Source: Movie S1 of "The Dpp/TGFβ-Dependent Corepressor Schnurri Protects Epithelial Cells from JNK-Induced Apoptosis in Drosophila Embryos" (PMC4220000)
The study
The authors ask how JNK signalling, a stress pathway that often leads to cell death, can operate in the embryonic epidermis during normal development. They use mutants, reporter genes and live imaging, including around dorsal closure, when the epidermis moves to close a gap on the embryo's dorsal side.

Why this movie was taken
It follows JNK activity live in an otherwise wild-type embryo (left, "Control") and a crumbs mutant (right, "crb mutant"), which loses epithelial apicobasal polarity. Both carry TRE-GFP, a transcriptional reporter of JNK (AP-1) activity; green is GFP. The grey panels below appear to be transmitted-light views of the same embryos (not labelled). Filming runs from stage 10/11 onward. The caption gives anterior left and dorsal top, but the control seems to be seen from another angle at first. Each side has its own clock: 6 to 441 min left, 10 to 669 min right, so the two are not time-matched. No scale bar; the microscope used for this movie is not stated.

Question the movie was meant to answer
Where and when is the JNK reporter active in each embryo, and does the pattern differ between the two genotypes?

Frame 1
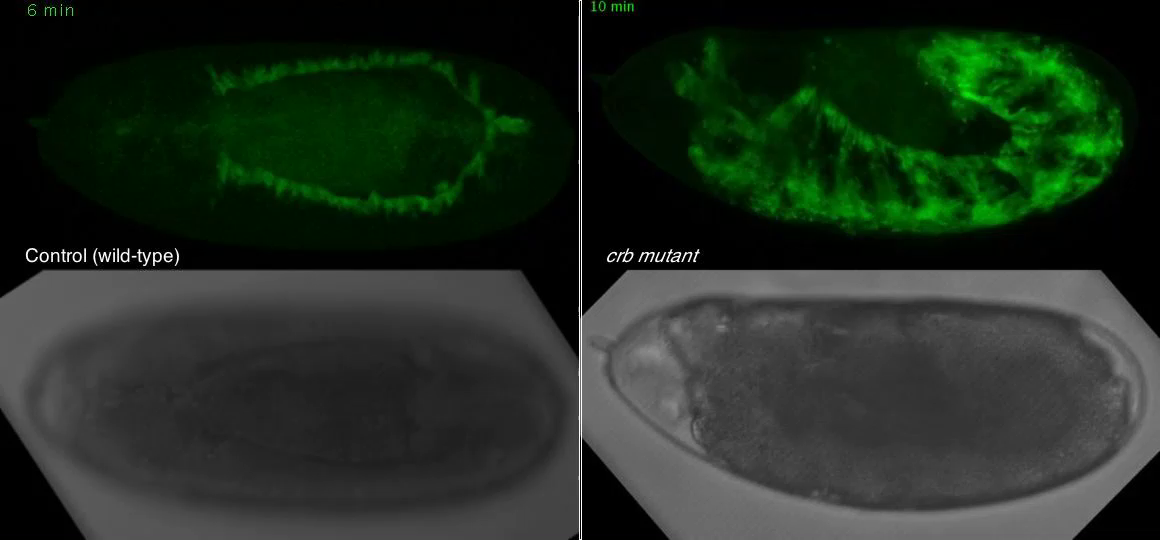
The epidermis is a single-layered epithelium whose dorsal gap is covered by the thin amnioserosa. In dorsal closure, known from other work, the JNK kinase Basket activates AP-1 in the dorsalmost epidermal cells. These leading-edge cells switch on genes such as *dpp* and *puckered*, and the two flanks are drawn together. The same pathway can drive apoptosis, so where it is active matters. TRE-GFP reports AP-1-driven transcription, but GFP must be made and mature and then persists, so it lags JNK activity and outlasts it.

The control, seen dorsally, already confines the reporter mainly to a narrow band of leading-edge cells along both flanks, as TRE reporters do in other embryos (PMC3324472). The flanks meet behind the amnioserosa, and a short reporter-positive line continues from there along the midline toward the tail. The wide gap suggests germ band retraction is largely finished and closure has far to go. The faint central haze could be weak amnioserosa expression or yolk autofluorescence.

The *crb* mutant, seen laterally, has reporter far beyond the dorsal margin, through lateral and ventral epidermis in patches separated by dark gaps. Reporter-positive tissue curls around the posterior onto the dorsal side, consistent with a germ band not yet retracted. Crumbs normally maintains the apical domain, so polarity loss probably triggers this ectopic JNK activity, directly or through cell stress. Whether these cells die is not yet visible.

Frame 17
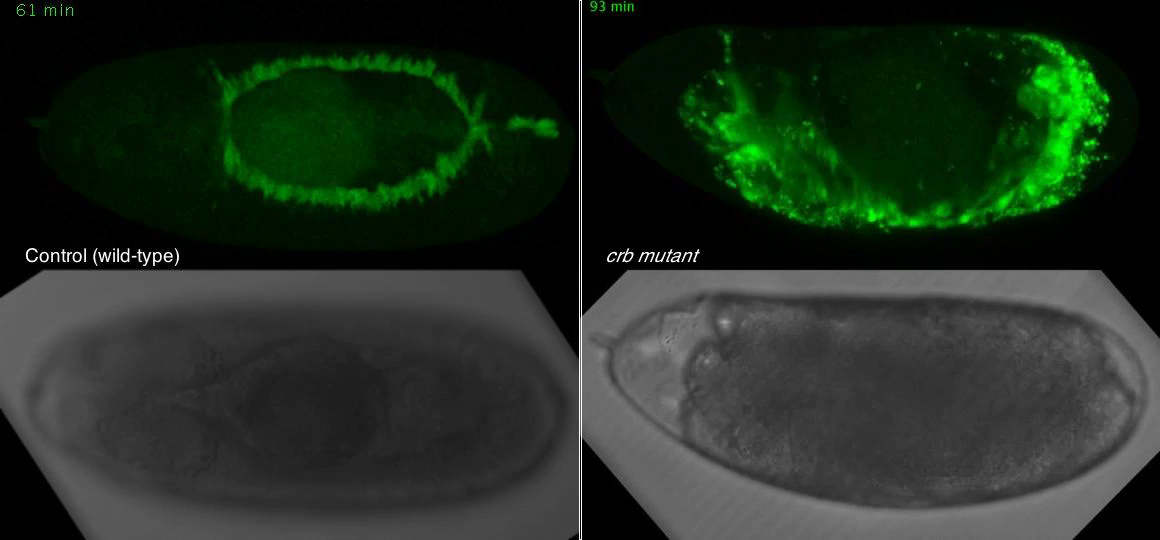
The *crb* epidermis is breaking up while its germ band draws back. Its reporter-positive sheet first brightens, then sheds bright, rounded bodies from its outer surface from about 36 min. These favour cell death, since *crb* null embryos show widespread epidermal apoptosis in other work (PMC5829512), although no death marker is shown and lost adhesion could also release rounded cells. The dorsal arm retreats toward the posterior, consistent with germ band retraction. From about 70 min, tissue at both ends also slips ventrally together, so the embryo is probably starting to roll. The lateral epidermis therefore narrows to a ventral strip with clumps at both ends partly because it is turning away, not necessarily because it has collapsed.

The control's leading-edge cells keep the reporter confined and remain a coherent epithelium. Their band brightens, thickens and joins anteriorly, enclosing an oval gap that has narrowed only slightly; the cells are probably elongating dorsoventrally. The reporter-positive line behind the posterior corner moves tailward and has separated as a small group by about 47 min, consistent with the last of germ band retraction. The central haze now matches the rounded, dark yolk mass in transmitted light, favouring yolk autofluorescence over amnioserosa expression.

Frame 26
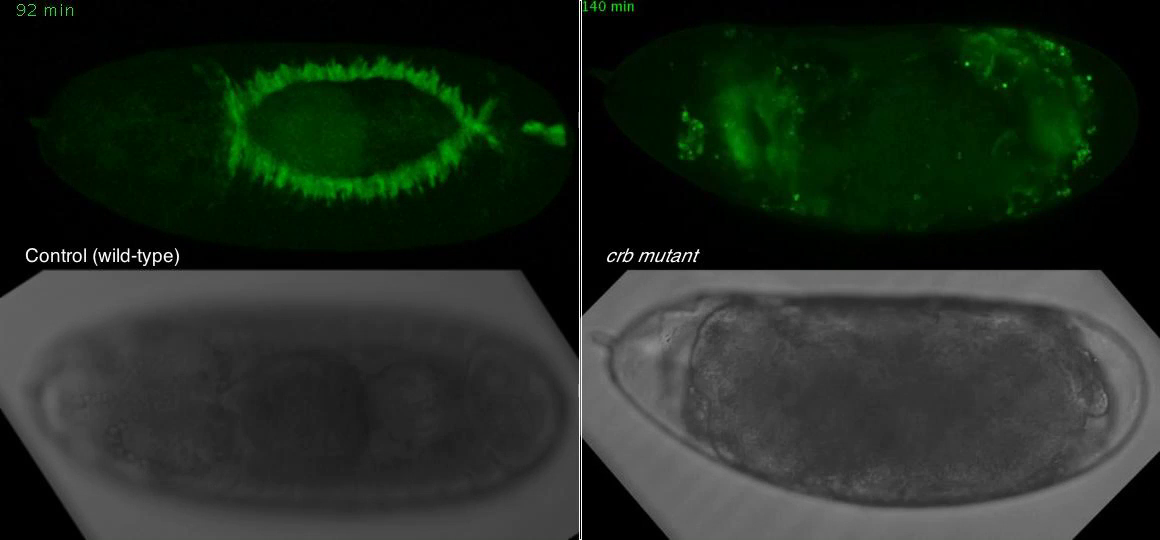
The *crb* embryo is probably rolling about its long axis, carrying its reporter-positive flank out of view. Tissue at the anterior and posterior ends moves ventrally at similar rates, and the ventral strip slides under the lower edge, breaking into islands by about 124 min and almost vanishing by 140 min. This leaves bright bodies at the two ends, diffuse signal deeper inside, and a dark yolky expanse facing us. GFP is normally stable for hours, so JNK switching off would not clear it this fast. Death and clearance of some cells could add to the loss, but the shared movement makes rotation the simpler explanation. In transmitted light, the body has pulled back from the posterior eggshell, which could be contraction or a different side of the embryo turning into outline.

The control's leading-edge cells carry closure forward while keeping strong reporter. Their inner margin advances more than their outer one and the band becomes comb-like, supporting dorsoventral elongation. The gap narrows by roughly a fifth but shortens little, becoming eye-shaped with a sharper posterior corner. In other work, amnioserosa contraction and a leading-edge actin cable supply the force; neither is labelled here.

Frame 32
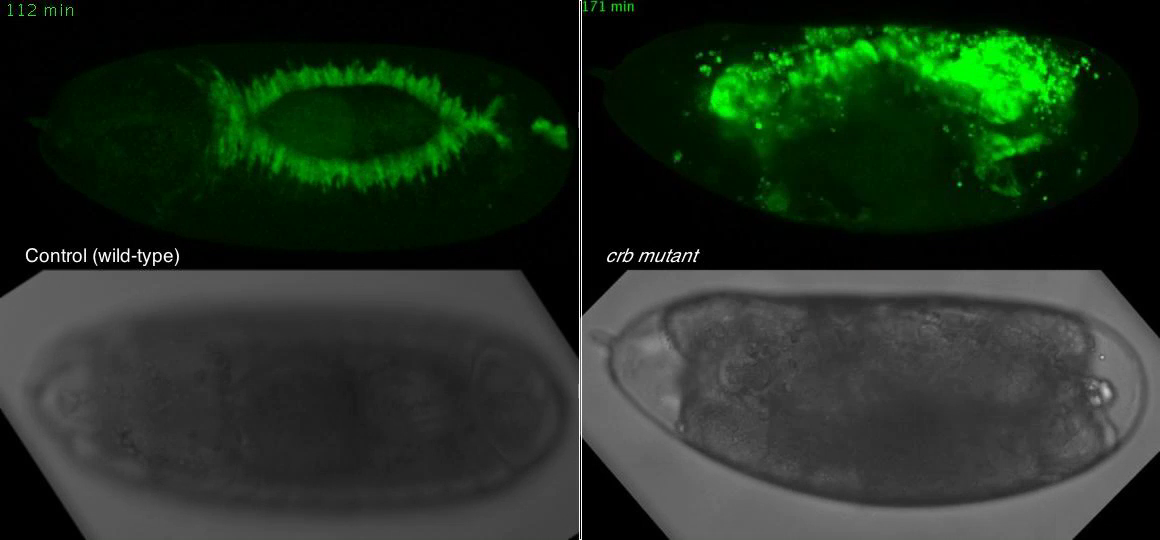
The *crb* embryo keeps rolling about its long axis inside the eggshell, now faster, bringing fresh reporter-positive tissue into view. Individual bright bodies and the posterior patch travel steadily ventrally together, while a brilliant, ragged mass comes over the opposite edge, mainly after 155 min. The dark expanse between the bright ends may be the open dorsal side, and the new tissue the other flank's epidermis. In *crb* mutants of other studies the amnioserosa disintegrates during germ band extension (PMC5829512), so the expanse may be yolk without its normal cover. The arriving cells carry abundant GFP, so JNK has been strongly active in them, though some of the rapid brightening is simply tissue entering focus. Their clumped, rounded bodies favour epithelial breakdown and probable death.

The control's leading-edge cells keep strong, confined reporter as the gap narrows by roughly another fifth and now shortens from both ends. The corners draw inward and reporter-positive tissue broadens at the anterior one, consistent with zippering, in which opposing flanks join at the corners.

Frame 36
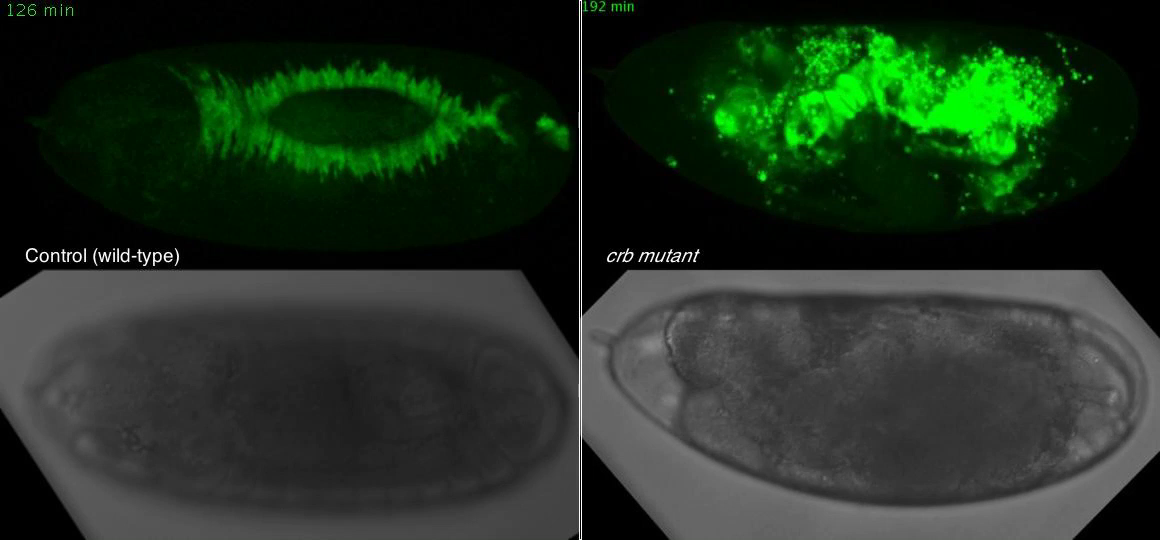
The *crb* epidermis keeps some local order even as it breaks up. As the embryo continues to roll, the new flank comes further into view, and along its margin facing the dark, yolk-rich expanse stands a row of elongated, reporter-positive cells, side by side and perpendicular to the edge. They resemble the control's leading-edge comb, so they are probably dorsal-margin cells that still elongate. This supports the expanse being the open dorsal side. The tissue behind them is also reporter-positive but crumbles into many small, rounded bodies, most densely toward the posterior. The margin is bent and broken, and shows no clear advance across the yolk beyond the rolling. JNK activity outside the leading edge therefore coincides with fragmentation, but that does not show that it causes death.

The control's leading-edge cells close the gap steadily, narrowing it by about a fifth and shortening it by about a tenth. The anterior corner recedes more than the posterior one, leaving a broader reporter-positive field behind it, consistent with faster anterior zippering.

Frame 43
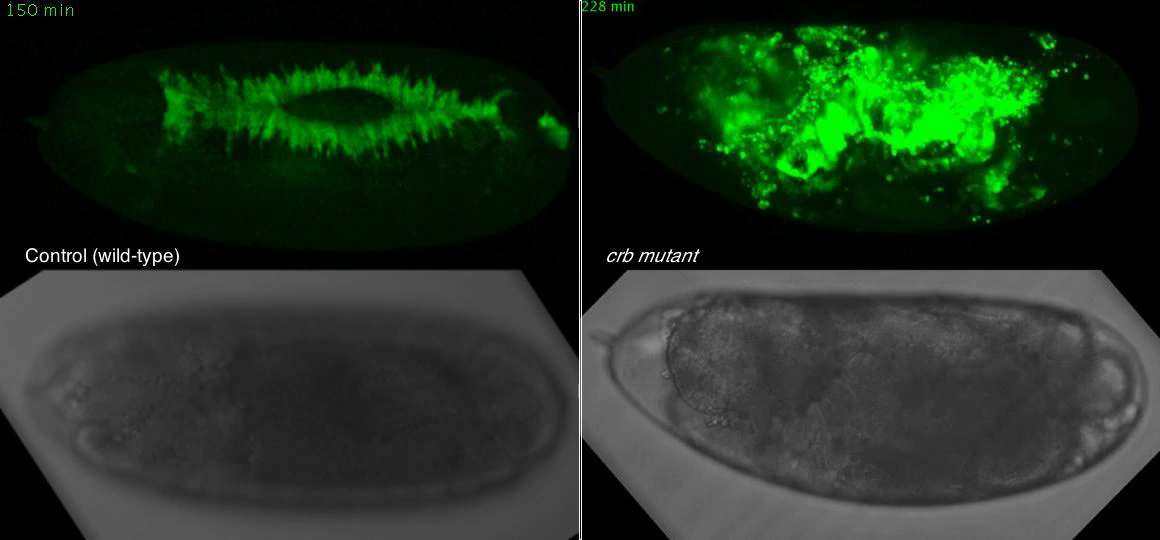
The control's leading-edge cells now zip the gap shut more quickly, while its flanks approach at an unchanged pace. In 24 min the gap loses roughly two fifths of its width and a third of its length, becoming a narrow slit. Width falls at the same rate as before, but the slit shortens about half again as fast, mostly because the posterior corner now recedes about three times as far as the anterior one. The anteriormost reporter-positive group slides toward the head, so the anterior field lengthens partly by stretching; this may hold back its corner and could be part of head involution, which in other work accompanies closure. Cells behind each corner keep their GFP after meeting, as expected for a stable reporter.

The *crb* flank contracts and clumps without forming a seam. Rolling stops at about 207 min. The posterior mass draws anteriorly and the elongated margin cells crowd into denser blocks, while a small hole within the tissue persists. The anterior margin shifts over the yolk but the posterior margin barely does, so rolling alone fits less well; local contraction or tissue flow probably contributes. Rounded, GFP-bearing bodies still scatter around the sheet, consistent with continuing breakdown. The signal is too saturated to judge whether JNK activity is rising.

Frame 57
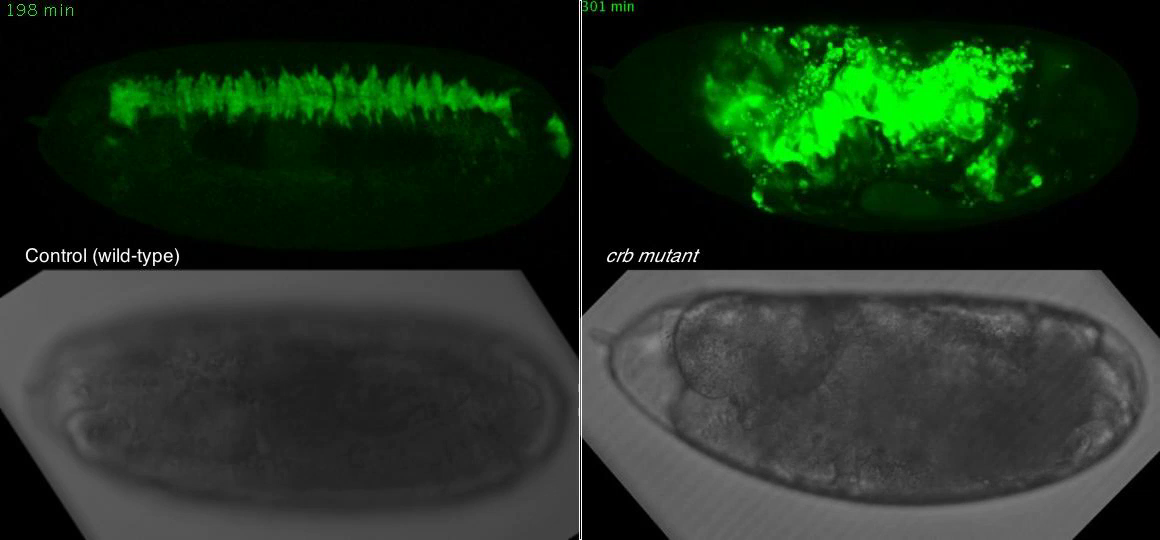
The control's leading-edge cells complete dorsal closure. The slit shortens steadily from both ends to a tiny opening by 181 min and is gone by 198 min, leaving one continuous midline seam. Reporter-positive cells from the two flanks now form a single comb of transverse bars. In other work, filopodia help match opposing segments. The band stays intact and sheds no visible fragments, so strong JNK reporter here accompanies orderly morphogenesis rather than obvious death; persistent GFP cannot show whether JNK is still active. The anteriormost group keeps sliding headward while the posterior end barely moves, which supports head involution.

The *crb* flank stays compact without closing. Its internal holes largely fill and its blocks merge, and the margin facing the yolk makes no advance, though the embryo is also slowly rolling back the way it came. Somewhat fewer loose bodies lie clear of the sheet, perhaps because macrophages engulfed them, they drifted away or they turned out of view. A smooth, dim oval becomes clearer within the open region, partly through this rolling, and a rounded anterior lobe enlarges in transmitted light; both may be poorly contained yolk or gut.

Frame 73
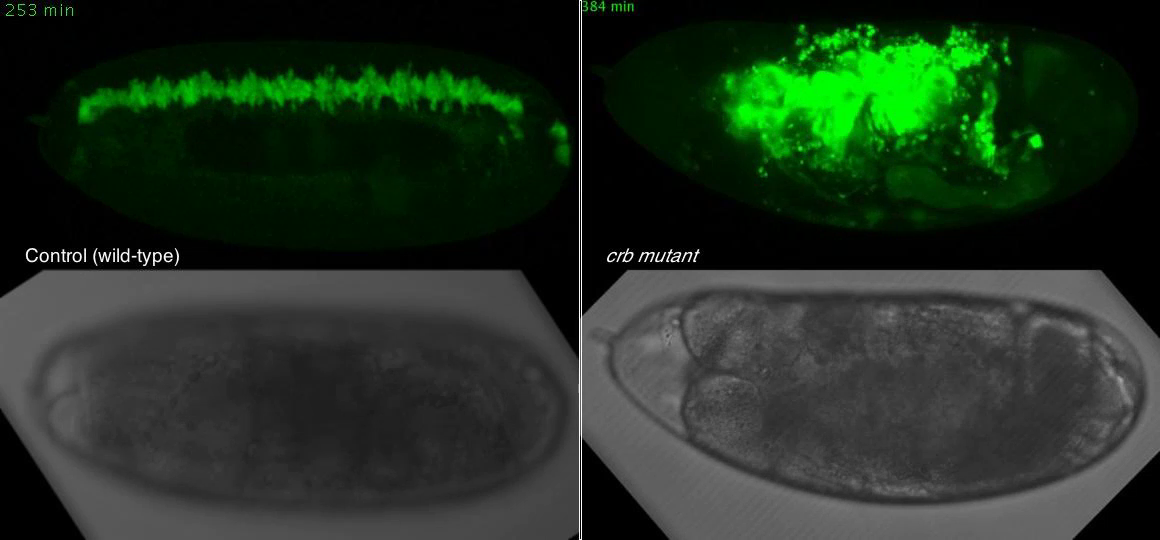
The control's fused leading-edge cells are settling into a seam that is being remodelled with the rest of the embryo. The band stays continuous, narrows by about a quarter and lengthens, mostly because its anterior end keeps sliding headward until about 235 min, again consistent with head involution. Its cells do not dim: brightness within the band holds or rises slightly, so total signal falls only because the band narrows. Stable GFP in packed cells would look the same whether or not JNK is still active.

The *crb* flank shortens by about a tenth instead of closing. The embryo rolls back faster, mainly between about 326 and 378 min, carrying the whole field dorsally. Beyond that shared shift, the broad arch in the tissue margin narrows to a slit as the tissue on either side converges, with strands running toward its apex. This looks like puckering under uncoordinated tension, perhaps residual actomyosin contractility. The dim oval lengthens into a smooth, curved, sausage-like body as more of it turns into view, favouring a gut or yolk compartment. In transmitted light, two rounded anterior lobes and a transverse posterior furrow become clearer, partly for the same reason.

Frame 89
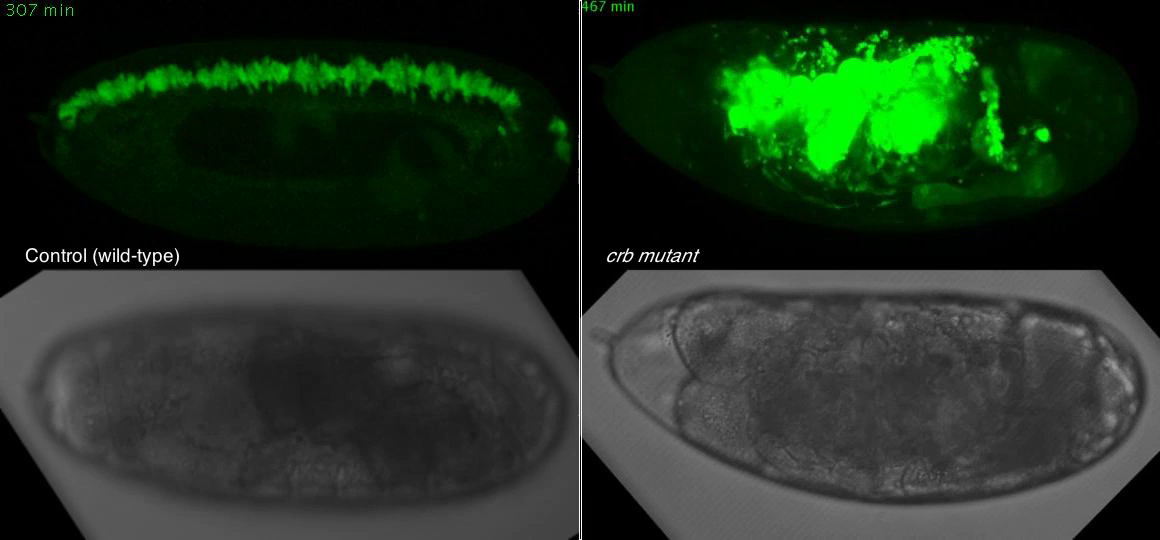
The *crb* flank is rounding into separate clumps as its GFP signal expands. The brightly reporting mass covers about a third more area although rolling has nearly stopped, so cells are probably still accumulating reporter, though swelling or tissue entering focus could add to it. The posterior block loses its striated margin cells into a nearly spherical mass, while the anterior one extends as a blunt tongue toward the yolk. That advance is local, since an isolated bright body nearby moves the opposite way, but it meets no opposing tissue and is not closure. Cells that have lost polarity but still adhere and contract would probably round up this way. Rounded bodies along the upper edge become clearer in transmitted light near the scattered GFP-bearing ones, supporting shed cells. Fine arcing threads sharpen across the open region, perhaps stretched cells. The sausage-like body straightens and slides posteriorly, consistent with moving gut.

The control's seam stays continuous and confined. Its anterior end moves slightly further headward while its middle bows toward the upper edge, probably partly because the embryo is rolling. The dark yolk gains a sharp anterior boundary and curved posterior contours, suggesting the midgut is becoming subdivided, as it does after closure in other work.

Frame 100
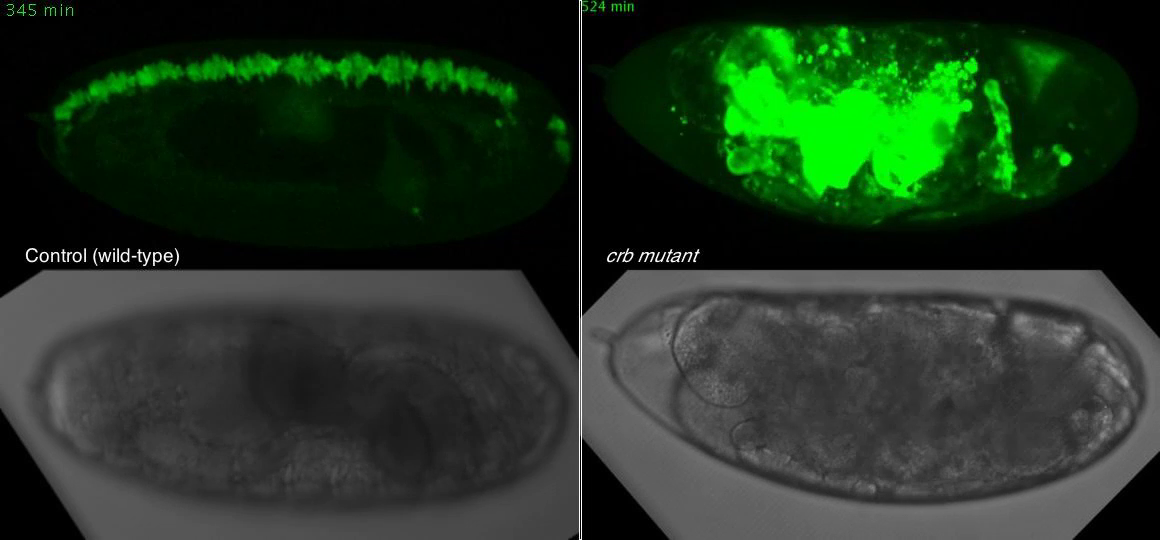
The *crb* embryo rolls ventrally again, mainly after about 490 min, as its epidermis stays in clumps. Both large blocks, the posterior strand and an isolated bright body shift ventrally together, while the sausage-like body slips toward the lower edge and nearly vanishes. Reporter-bearing tissue appears over the opposite edge near the head, mostly after about 500 min, and a smooth GFP wedge beside the posterior furrow brightens, both probably turned into view. Some changes are local: the cleft between the blocks shortens as they merge at its base, the posterior block becomes ragged, and rounded, partly hollow bodies become clearer anteriorly, perhaps vesiculated or dying cells. GFP stays saturated, so current JNK activity cannot be judged.

The control's fused leading-edge cells keep one narrow, beaded seam whose ends hardly move; its shift toward the upper edge probably reflects slight rolling. Beneath them, the dark yolk increasingly separates into rounded compartments with curved boundaries, strengthening the case for midgut constriction. Internal organs are thus being shaped under a closed epidermis. The reporter does not spread through that epidermis, but a single small posterior cell away from the seam becomes detectable from about 318 min.

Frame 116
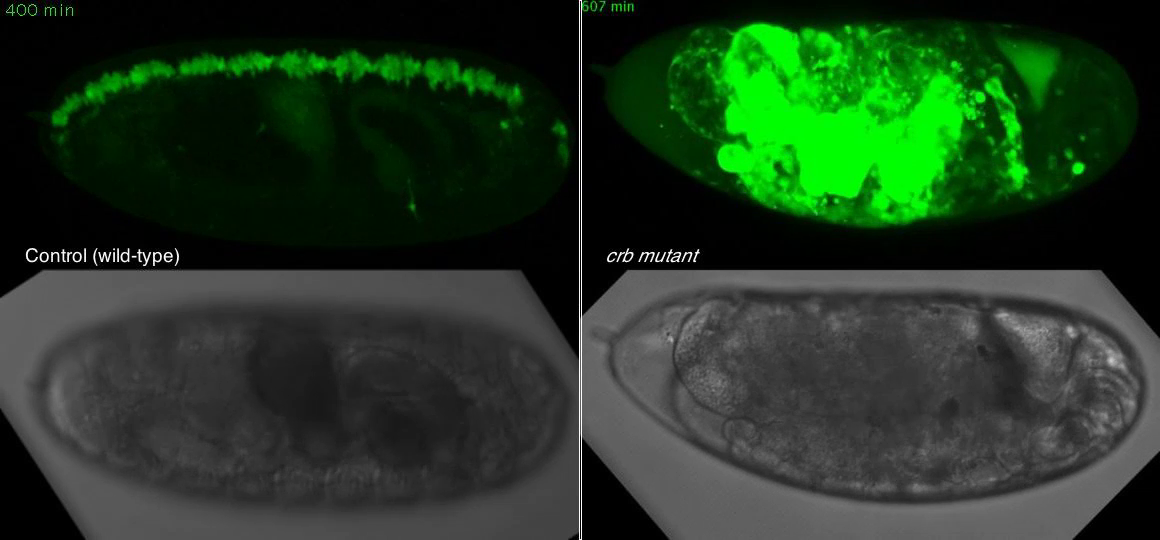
The *crb* epidermis has nearly stopped moving as a sheet, but its remains keep changing cell by cell. Rolling ends at about 540 min, after which the large blocks and the cleft between them hold their place. GFP nevertheless rises gradually in dim tissue along the lower edge and in a partly hollow anterior body, which becomes solidly bright. Continued reporter production in some cells would explain this. However, the fluid between tissue and anterior eggshell also brightens by more than half, evenly and with a sharp limit at the shell, as expected if broken cells are leaking GFP. The late rise is therefore not a clean measure of JNK. The posterior strand becomes thinner and beaded, consistent with ongoing fragmentation.

The control's seam barely changes, so its epidermis stays closed with reporter concentrated there. Away from it, the small posterior cell roughly doubles in brightness and shows fine processes by about 386 min while staying in place, which fits a neuron better than a roaming macrophage. JNK signalling is known in embryonic pioneer neurons (PMC10713690). Beneath the seam, the dark yolk chamber gains straighter boundaries, and a curved, faintly fluorescent loop sharpens posteriorly, probably gut wall or autofluorescent contents.

